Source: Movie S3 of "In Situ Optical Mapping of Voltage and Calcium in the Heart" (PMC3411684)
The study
The authors build an imaging system with one fast camera and several switched LEDs, and test whether fluorescent dyes can be used to map membrane voltage and intracellular calcium in rat hearts, both isolated and in the open chest of anaesthetised, ventilated rats.

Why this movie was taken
It belongs to the in vivo voltage experiments, in a male Sprague-Dawley rat heart in sinus rhythm. The proximal left anterior descending coronary artery was tied off 1 hour earlier to mimic acute myocardial infarction, and the near-infrared voltage dye di-4-ANBDQPQ was then injected via the aorta with the ligature in place. Blebbistatin reduces but does not eliminate motion; cardiopulmonary bypass supports perfusion. Single panel labelled "Voltage": normalized dye fluorescence in false colour, apparently blue low to red high (no colour bar in the movie); the uniform dark blue surround appears to be masked background. The camera ran at 510 or 530 frames per second; the movie's frame interval is not stated, and there is no clock or scale bar.

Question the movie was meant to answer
How does the voltage signal change across the heart surface over time after the coronary ligation, and does it differ between regions?

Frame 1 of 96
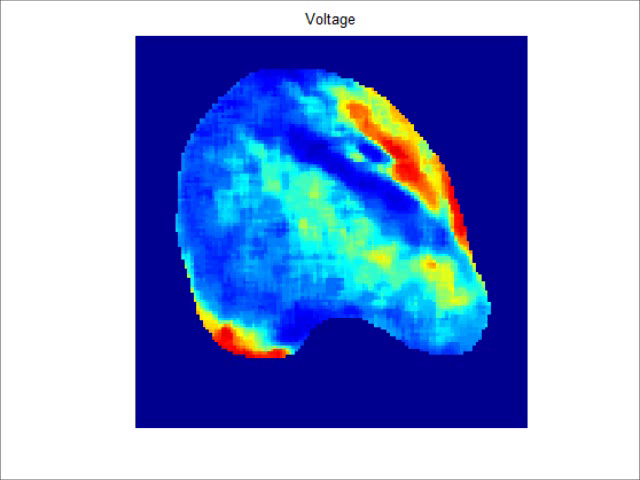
The ventricular wall is an electrically coupled sheet of cardiomyocytes. In sinus rhythm the Purkinje network delivers excitation, sodium channels depolarize each myocyte, gap junctions pass the current on, and potassium currents then repolarize the cells; rat action potentials are brief because transient outward current is strong. Di-4-ANBDQPQ in the membranes reports these voltage swings. Ligating the left anterior descending artery starves its territory of oxygen. In other ischaemic hearts, ATP loss opens KATP channels and extracellular potassium rises, so myocytes partly depolarize, conduct slowly and fire small, short action potentials. The movie asks whether the threatened muscle still activates like its neighbours.

Here most of the epicardium reports low to intermediate signal, so much of the ventricle is probably near rest, between beats or at the edge of one. The tissue is not uniform: a strip along one lateral margin and a patch at the opposite lower border are high, while an elongated low band runs beside the strip, with an intermediate zone across the central wall. Early depolarization, persistent injury depolarization or residual motion at the curved edges could each explain the high areas. Because the dye arrived after ligation, poor loading may also distort the ischaemic zone, which one normalized frame cannot identify.

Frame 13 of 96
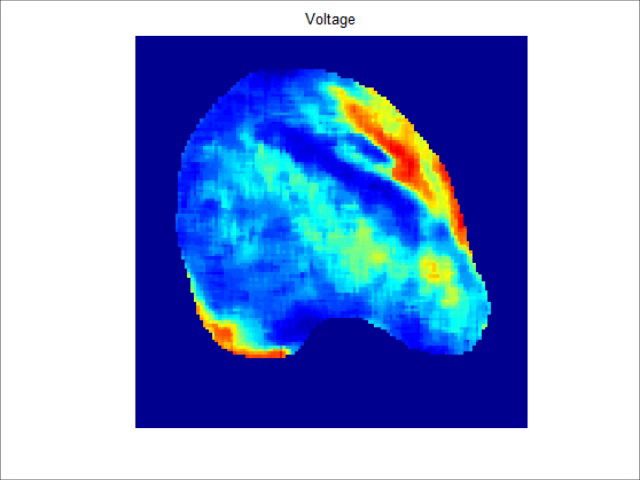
The ventricle has not fired a visible beat over this interval: no depolarization front leaves the high lateral strip or crosses the central wall. Most of the myocardium therefore probably remains in diastole, with inward-rectifier potassium current holding its myocytes near rest until the next sinus impulse arrives. The strip stays high and the adjacent band low. The lower-border patch fades slightly and the patches in the central wall and toward the narrow end rearrange, but most of these changes are small enough to be noise or slight motion.

The movie holds each recorded map for six frames, so this interval contains only two updates, about 4 ms if each map is one camera exposure. That is a short test, but the stationary strip still weakens the earlier idea that it marks early activation, because well-coupled myocytes would excite at least their near neighbours within a few milliseconds. Persistent ischaemic depolarization could hold it high, but so could uneven dye loading, normalization or edge motion. The sharper test will be whether the strip and band change when the rest of the ventricle activates.

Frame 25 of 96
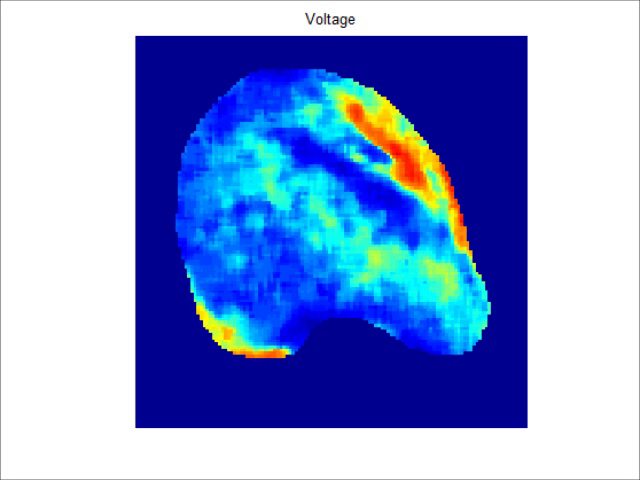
The ventricle still has not fired: no upstroke crosses the wall, and the central myocardium stays low to intermediate, so most myocytes are probably still in diastole. Only four map updates have passed since the start, about 8 ms if each map is one camera exposure. Rat sinus beats in other work come roughly 155-170 ms apart (PMC5813022, PMC4232439), so this quiet is only a small part of one diastole and says nothing about a failure to fire.

The lateral strip remains high beside the low band, with only slight reshaping. In coupled myocardium, gap-junction current normally smooths resting voltage differences between neighbours, so such a steep, fixed border suggests either poor coupling, as can develop in ischaemia, or a non-electrical cause such as uneven dye signal or motion.

The lower-border patch keeps weakening gradually, perhaps through late repolarization, but slow wall relaxation at a curved edge could look the same. The intermediate central patches break up and shift without a consistent direction, which argues against conduction. Neither region can yet be identified as ischaemic.

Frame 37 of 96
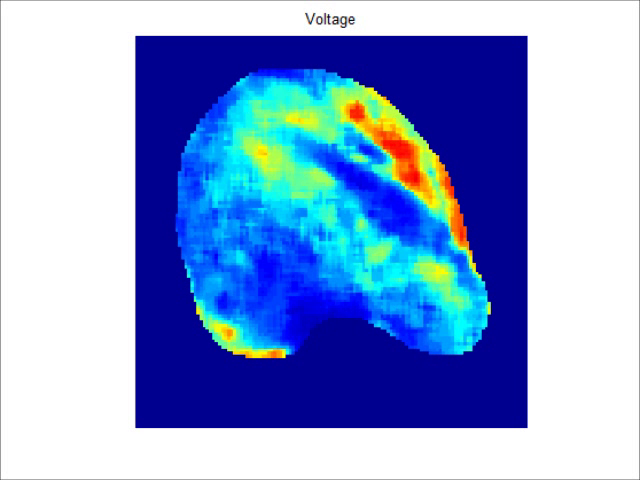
The myocardium across the broad end of the heart may be starting to depolarize. Between frames 31 and 37 its signal climbs from low to intermediate over a connected area, with the strongest foci on either side of the low band's upper end. This is the first change larger than the earlier flicker. A sinus impulse reaching the epicardium from the Purkinje network could produce it: sodium current fires the first myocytes and gap junctions recruit their neighbours.

The response is still regional. The low band's upper end is partly filled in, but its body stays low, and the muscle near the lower notch remains low or falls slightly. That lag could be normal activation order, ischaemic slowing or poor dye signal. The lateral strip is already high and barely changes, so it does not look like the source.

The rise is modest, so wall movement, perhaps from late filling, remains possible. A rapid spread to the rest of the wall would favour excitation.

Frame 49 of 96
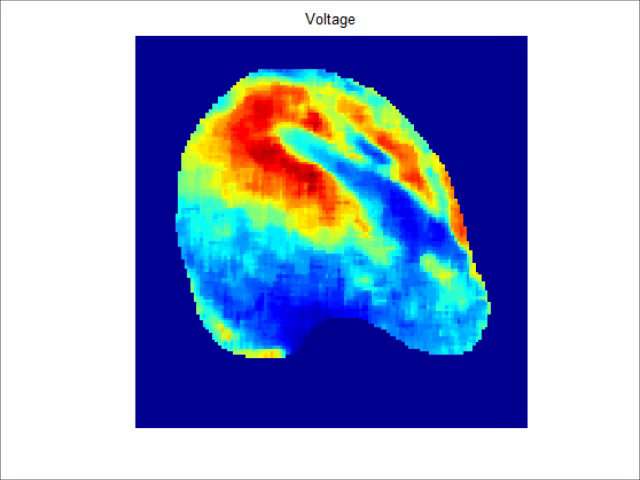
The myocardium at the broad end is now most likely firing: its signal climbs steeply to the highest level seen there, and the depolarized area expands toward the lateral margin and partway down the central wall. This strengthens the earlier reading of excitation, with sodium current firing myocytes and gap-junction current recruiting their neighbours.

The spread is uneven. High signal wraps around the low band's upper end, which reaches only an intermediate level, while the band's body stays low. Muscle near the notch and in the narrow end has not risen, so it is either activated later or failing to respond. Ischaemic slowing or block could do this, but so could poor dye loading, and the ligated territory is not marked.

The broad end makes most of its rise in about three map updates, roughly 6 ms if each map is one camera exposure. That is a believable optical upstroke: in rabbit ventricle a related near-infrared dye rose over about 10 ms where epicardial microelectrodes rose in about 2 ms, because the dye averages light from a depth of muscle (PMC4400155). The lateral strip dims slightly meanwhile, so it is not following this upstroke.

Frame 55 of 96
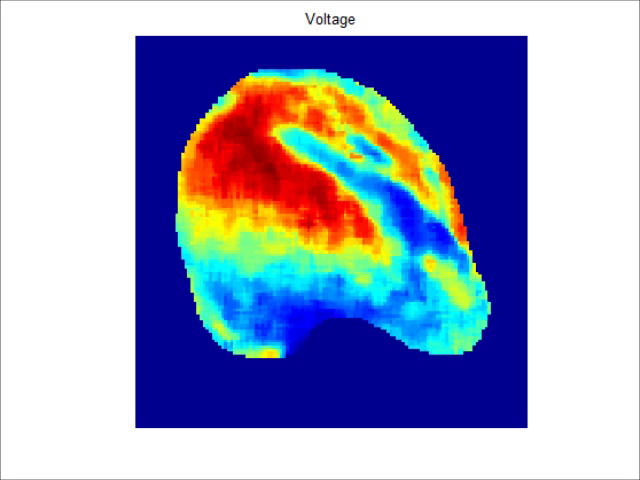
Excitation is now advancing through the wall as a coherent wave. The depolarized region at the broad end reaches the margin opposite the lateral strip, and its leading edge moves down the central wall toward the notch. This order, with neighbours rising in turn, fits gap-junction current bringing each myocyte to sodium-channel threshold, and makes scattered motion a weaker explanation. The muscle ahead of the edge and part of the narrow end have begun to rise, so I would now read their earlier lag as later activation rather than block, although the muscle beside the notch is still low.

The low band does not join in. Its body stays low and its upper end does not rise further, even though the muscle along its flank is now strongly depolarized. That favours inexcitable or poorly coupled ischaemic muscle, or a non-electrical cause such as weak dye or an overlying vessel, over simple delay. The broad gradient at the wave's edge could reflect slow conduction, but signal smoothing would also widen it. The lateral strip barely changes.

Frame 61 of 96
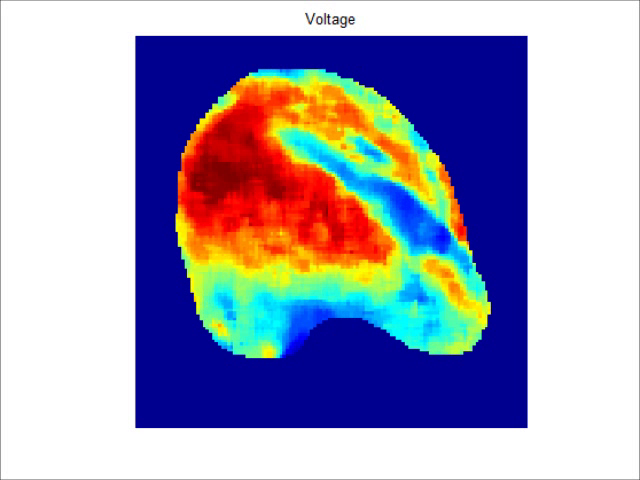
The wave keeps recruiting myocardium. The strongly depolarized zone widens toward the notch, most of all along the margin opposite the lateral strip, so its leading edge now lies almost straight across the wall. Ahead of it, muscle at the lower border climbs from low to intermediate, and a strip in the narrow end beyond the low band's lower tip becomes high. These regions therefore do respond, later, which supports delay over block. Only the muscle right beside the notch remains low.

The peak shifts from the band's flank toward the opposite margin, and signal along the flank eases slightly. Transient outward potassium current may be starting early repolarization there, but the drop is small.

The low band's body rises only marginally while both flanks stay high, so its deficit persists; weak electrical response and poor dye signal still both fit. Five map updates separate the last quiet map from this one, about 10 ms if each map is one camera exposure. Rat QRS complexes in other work last about 18-22 ms (PMC4232439, PMC5813022), so the spread so far fits ordinary ventricular activation and does not by itself call for ischaemic slowing.

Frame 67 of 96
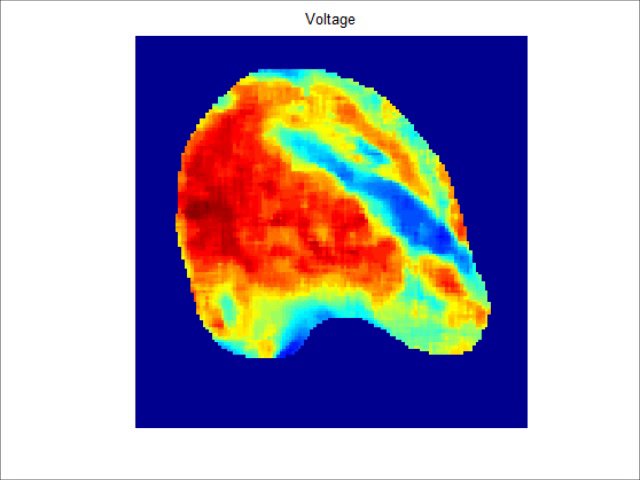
The myocytes that fired first have begun to repolarize while later ones are still depolarizing, so both limbs of the action potential now share the wall. Signal at the broad end and between the low band's upper end and the lateral strip eases, whereas the leading edge carries high signal closer to the notch and the peak moves down the margin opposite the strip. Transient outward and other potassium currents probably drive the fall. It begins in early-activated muscle, as activation order predicts, but it is not even there: the band's flank has lost about 40% of its rise and the broad end about 20%, although both fired together. The flank's action potential may therefore be briefer, as ischaemia can cause, or motion may be adding to its fall.

The lower border and narrow end rise substantially, and even muscle along the notch climbs from low toward intermediate, leaving only one corner low. Late activation therefore explains most of this region better than block.

The low band's body neither rises clearly nor follows its flank's decline. Inexcitable ischaemic muscle and poor dye signal remain possible, and contraction may be starting to distort the signal.

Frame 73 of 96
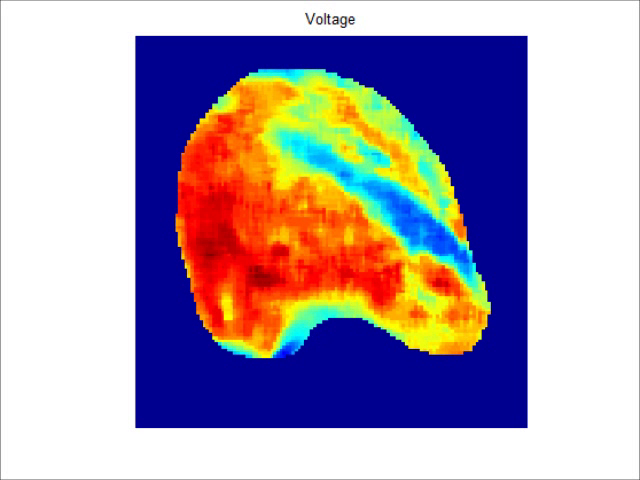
The last-activated myocardium is now depolarized while repolarization spreads behind it. Within one map update the lower border climbs from intermediate to high, and the peak moves down the margin opposite the lateral strip into muscle above the notch. Meanwhile the broad end and the low band's flank each decline by a smaller step. A faster rise than fall is what action potentials should give: sodium current fires myocytes quickly, whereas potassium currents repolarize them more gradually.

The two early sites keep diverging. The flank has now lost over half its rise, about five updates or 10 ms after it fired if each map is one camera exposure, which is close to the 10 ms half-duration of isolated rat epicardial myocytes (PMC2862027). The broad end still holds about 70% of its rise. A brief flank action potential is therefore plausible, though motion could exaggerate the contrast.

The narrow end also keeps rising but stays mostly intermediate, so its response is later or smaller. Muscle along the notch gains a little; its persistently low corner could reflect averaging with background at the mask edge.

The low band's body barely changes between active neighbours, so its deficit is not just late arrival by the main wave, though inexcitable ischaemic muscle and poor dye signal remain unresolved. The lateral strip fades and breaks up slightly, which could be repolarization or motion.

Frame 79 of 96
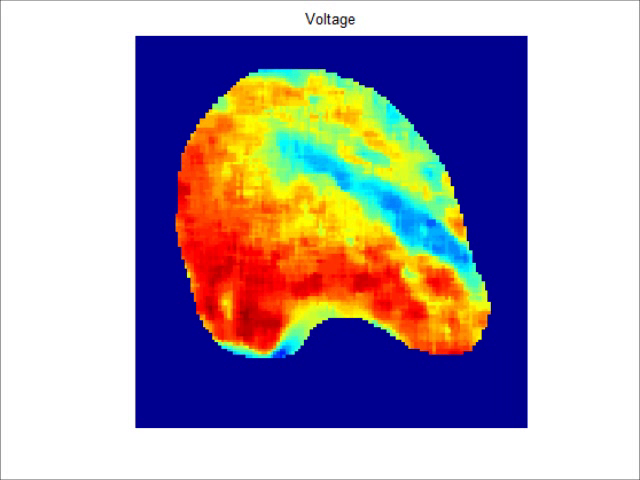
Repolarization is now overtaking the central wall, while the last-activated myocytes near the lower border and narrow end reach or near their peak. Signal along the low band's flank falls clearly, to about a quarter of its rise, and the fall widens into the central wall. The broad end hardly declines at this step and holds about two thirds of its rise, although it fired with the flank; the margin opposite the lateral strip, which peaked later, stays higher still. Recovery therefore follows activation order only in outline. It is earliest beside the low band, so action potentials may be shorter there, as has been measured in ischaemic rabbit muscle (PMC5581400), or wall motion may be lowering the signal. The ligated territory is unmarked, so the movie cannot choose.

The narrow end, including its tip, climbs from intermediate to mostly high, so I would revise the last note: its response is mainly delayed, not small. Muscle along the notch gains slightly, but its corner stays low.

The low band's body rises a little as the lateral strip fades and fragments. Weak, late depolarization or passive current from excited neighbours could lift the band, but opposite changes on either side of a steep border could also come from contraction shifting unevenly stained tissue. Since the band remains far below its neighbours, the small rise does not establish a propagated action potential there.

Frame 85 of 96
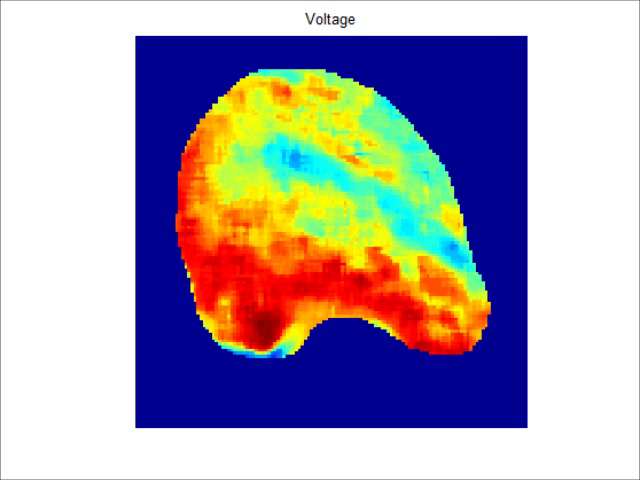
Repolarization is clearing the central wall outward from the low band's flank, so the myocytes still depolarized form a band along the lower border, above the notch and into the narrow end. Central signal drops to intermediate, while the lower border reaches its strongest peak and muscle along the notch climbs distinctly. That notch response makes late activation more likely than block there, although only its extreme corner stays low. The upper part of the narrow end is already easing as its tip rises.

The low band now fills in along its whole length, its upper end as well as its body, while the muscle on both sides falls. The lowest patch near its upper end is no longer the band but the flank beside it, which has lost most of its rise. Very late activation of poorly coupled ischaemic muscle could do this. The lateral strip, however, sinks well below its diastolic level, and a strip that is high at rest and falls through the beat is opposite to an action potential. Contraction shifting unevenly stained tissue is the likelier explanation for the strip than persistent injury depolarization, and it may lift the band as well.

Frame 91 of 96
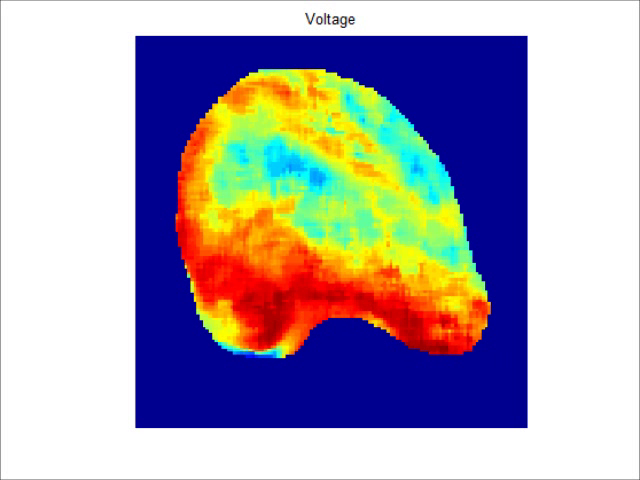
The central myocytes are now mostly repolarized, while muscle around the notch is only reaching its highest signal so far. Potassium currents probably drive the central fall, which has spread from the low band's flank until the central wall is low to intermediate. The notch rim climbs from intermediate to high and joins the lower border and narrow end in one continuous depolarized band, so late response, rather than block, now fits nearly all of it. The outer lower corner already declines.

The notch reaches this level nine map updates after the broad end began to rise, about 17-18 ms if each map is one camera exposure. That is within a rat QRS complex, about 18-22 ms in other work (PMC4232439, PMC5813022), so the late notch need not mean pathological slowing, although the movie does not exclude some.

The broad end never recovers as its neighbour the flank does: it stays at about two thirds of its rise, and its rim brightens again, against the recovery sequence. The low band's body also rises to intermediate, now above the sinking lateral strip. That reversal still favours motion of unevenly stained tissue, though activation arriving some 10-15 ms after the flank's is short enough to be a real ischaemic delay.

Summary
Ventricular myocytes form a sheet coupled by gap junctions. Sodium current depolarizes each cell, local current recruits its neighbours, and potassium currents restore rest; di-4-ANBDQPQ reports these swings. The movie shows late diastole, activation and early repolarization of one sinus beat, and ends before recovery is complete: about a third of the responsive wall has its highest signal in the last map. It holds 16 maps, each shown for six frames, so if each map is one camera exposure the whole sequence lasts about 30 ms. Through frame 25 the wall was mostly low, consistent with diastole. The broad end began rising between frames 31 and 37, and by 61 the leading edge lay across the central wall. By 73 the lower border had joined in. Recovery began by 67, first along the low band's flank, and spread through the central wall by 79-91, while the notch and narrow end were still high. On that clock, the middle 90% of the wall activated within about 12 ms, and onset to the notch's late high took about 18 ms. Rat QRS complexes in other work last about 18-22 ms (PMC4232439, PMC5813022), so this is ordinary activation speed. The low band and lateral strip behaved differently from the rest.

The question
The movie answers it partly. Voltage signal clearly differs between regions within the beat: the broad end rises first (37) and peaks around 49-61, the lower border peaks around 85 and the notch is highest at 91. The low band's body stays low through 73 and reaches intermediate only by 91, while the lateral strip starts high and falls. Nearly all of the wall eventually responds, so I see sequence and delay more than a large silent zone. The movie cannot attribute these differences to ligation: the ischaemic territory is unmarked, this movie has no pre-ligation or sham recording, and dye entered after the tie. It covers part of one beat, so it says nothing about change over the hour.

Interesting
First, recovery is uneven among sites that fired together. The low band's flank loses half its rise in about 10 ms on that clock and nearly all of it by 91, while the broad end holds about two thirds. Ischaemia shortens action potentials in rabbit hearts (PMC5581400), but isolated rat epicardial myocytes also half-recover in about 10 ms (PMC2862027), so the flank may be normal and the broad end's signal prolonged or distorted by motion. My confidence in the difference is high, in its cause low. Ratiometric recording or full mechanical arrest, with durations mapped before and after ligation, would test it.

Second, the low band fills in along its whole length as its flank and the adjacent strip sink (79-91). Contraction moving unevenly stained tissue, or an overlying vessel, is my slight favourite; activation some 10-15 ms late in ischaemic muscle is a serious alternative. I am moderately confident that the strip's fall is not an action potential. Motion tracking, raw dye images, a perfusion marker and microelectrodes in the band would separate these.

Third, the notch and narrow end respond last. Since the total spread fits a normal rat QRS, normal activation order is the simpler explanation, and slowed conduction around poorly perfused muscle remains possible. My confidence is low to moderate. Comparing the same heart before and after ligation, with contact electrograms there, would decide.

